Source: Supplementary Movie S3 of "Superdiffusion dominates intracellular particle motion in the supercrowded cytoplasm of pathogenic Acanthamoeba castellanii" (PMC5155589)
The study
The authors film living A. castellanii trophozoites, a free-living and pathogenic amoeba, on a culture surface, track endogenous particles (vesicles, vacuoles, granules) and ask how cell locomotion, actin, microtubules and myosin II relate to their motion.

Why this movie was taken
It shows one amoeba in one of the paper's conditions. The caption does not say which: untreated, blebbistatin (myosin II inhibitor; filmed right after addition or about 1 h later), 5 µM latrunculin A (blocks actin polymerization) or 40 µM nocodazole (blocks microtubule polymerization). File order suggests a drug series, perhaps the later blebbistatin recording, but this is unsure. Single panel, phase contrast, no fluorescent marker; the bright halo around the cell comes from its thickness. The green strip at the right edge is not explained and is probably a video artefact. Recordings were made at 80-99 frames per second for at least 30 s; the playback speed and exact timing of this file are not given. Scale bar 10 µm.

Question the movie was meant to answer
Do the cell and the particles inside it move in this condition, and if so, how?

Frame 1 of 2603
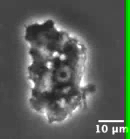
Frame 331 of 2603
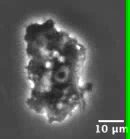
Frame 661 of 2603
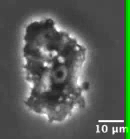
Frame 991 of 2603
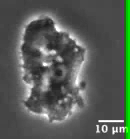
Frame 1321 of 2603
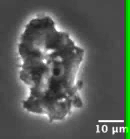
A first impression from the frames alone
A broad pale compartment is drawn into a narrow band that hooks around the nucleolus. At frame 1 a pale wedge, very roughly 4-5 µm wide and 8 µm long, lies beside the nucleus with dark cytoplasm between them. By about 1114-1321 it reaches the pale nuclear rim. By 1634 it is a thin band about 2 µm wide and over 10 µm long, and by 2376-2599 its upper end curves over the nucleolus. Meanwhile the rim on the opposite side of the nucleolus loses contrast. The notes treat the nucleus alone and never explain this structure. It could be a large vacuole or an organelle-poor channel sheared and squeezed by cytoplasmic flow, a membrane sheet wrapping the nucleus, or the nucleus itself stretched into a tail. The elongation is visible; its identity is inference. If soft, it is a natural internal strain gauge showing that the perinuclear cytoplasm is stretched while the cell crawls.

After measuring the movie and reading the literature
Pale patch squeezed near nucleus, not clearly stretched
In one crawling amoeba filmed about an hour after a myosin drug, a pale patch ahead of the nucleus narrows to about half its width as the nucleus reaches it, and a pale arc that appears beside the nucleus makes the two look like one long hooked band, though the patch itself does not lengthen.

This is one cell in one movie, and its key test cannot be run: without depth or a label, contact with the nucleus cannot be told from overlap. A focus check did not clear the movie, since sharpness falls by a third.

The movie is the cell of Fig 5D, about one hour after blebbistatin, when motion had restarted. A pale patch lies between the nucleus and the advancing flank. The first reader saw it drawn into a long band hooking around the nucleolus. The appearance is real; stretching of one body is not supported.

Seen: away from the nucleus the patch narrows from 4.0 to 2.1 µm by frame 2201 and 1.7 µm at the end; its area falls from 29 to 11 µm². It drifts left about 2 µm while the nucleolus moves almost 4 µm towards it. Cytoplasm behind moves left faster than cytoplasm at the patch, so the region is squeezed sideways. Optical flow predicts a width ratio of 0.64-0.71 and a length ratio of 0.96-1.09.

The apparent growth from 8.5 to 14.8 µm comes from joining two pale features. The lower part stays 8-9 µm long, then shortens. The hook gains 7.3 µm² between frames 1001 and 1401 while the tail loses 1.3; later the tail halves and the hook does not grow. The two are separate by frame 2401. The hook lies at the starting radius of the nuclear rim.

Against this reading: joined area is nearly constant until frame 2201, as for a drawn-out compartment; flow traces most of the hook to the patch edge and gap, not the rim; and real narrowing exceeds the flow prediction. The opposite rim does fade, but so do the upper and lower rims. A blur control shows that blur alone would not erase the right rim.

Untested: what the patch is, what drives the flow, and whether the drug history matters. Mottled, soft edges in Fig 5D suggest thin or organelle-poor cytoplasm, by inference.

By eye, 0 of 4 other movies show such a patch; an automatic search was too unspecific to confirm this. The paper plots particle motion for this condition in Figs 5E-F and 6B but does not mention the patch. Phase-contrast work on this amoeba warns that halos hide internal structures. The result is a modest example of convergent flow and a caution against using merged pale features as a strain gauge.

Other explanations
1. Soft bounded compartment (vacuole) stretched and moulded round the nucleus, about 16%. For: continuous band at 1601-2201; distance locks after contact; joined area 29.0 -> 27.8 µm² to 2201; flow takes hook points back to the patch edge. Against: hook gains 7.3 µm² while tail loses 1.3; tail does not lengthen; T115 total falls 29.1 -> 19.7 after 1401; two pieces by 2401; no sharp wall seen in Fig 5D.
2. Unrelated structures overlapping in projection, with or without focus drift, about 20% (raised after). For: Laplacian variance falls steadily 552 -> 371 and the right-hand nucleolus edge slope 25.6 -> 15.0; right rim contrast falls 113 against 73 -> 76 against 92. Against: a 1 px blur drops Laplacian variance to 111 but leaves rim contrast at 107 against 75, so blur alone does not remove the right rim; it should not lock the patch-nucleolus distance either.
3. Membrane sheet round the nucleus, about 3%: untestable without a label.
4. Nucleus stretched into a tail, about 2%. Against: separate patch from frame 1; rim radius constant.
5. Video artefact, about 1%: 207 of 520 steps between kept frames are near duplicates, but the trends are slow and steady.

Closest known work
PMC5155589 (source, opened): same recording; reports restarted motion and drift after blebbistatin, and intracellular flow in other conditions. Not there: the patch, its narrowing, or the nucleus meeting it. PMC10100661 (opened by keyword): nearest other paper; phase-contrast outlines of A. castellanii nuclei and vacuoles, with a warning that halos and shade-off hide internal structures; concerns infection, with no such patch in the passages read. PMC9179490 (opened by keyword, no match): centrosome and nucleus position in Dictyostelium. PMC7480866 and PMC6250837: search listings only, not opened. Six searches gave no paper on this event; coverage is limited to PMC titles and abstracts. Left as new: one measured example of a pale region narrowing ahead of the nucleus.

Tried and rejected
Row-by-row ridge tracing jumped to another peak after frame 2001; later values not used. Segmentation merged with a bright vesicle at 1201-1401; those lengths not used. 'Hook is only the original nuclear rim' tested by backward flow and not supported. Uneven rim as a special sign rejected: S4 and S5 have it too. Automatic search for similar patches in other movies was not specific. Focus-drift check: sharpness does fall, so drift is not excluded. Skeleton lengths too noisy.

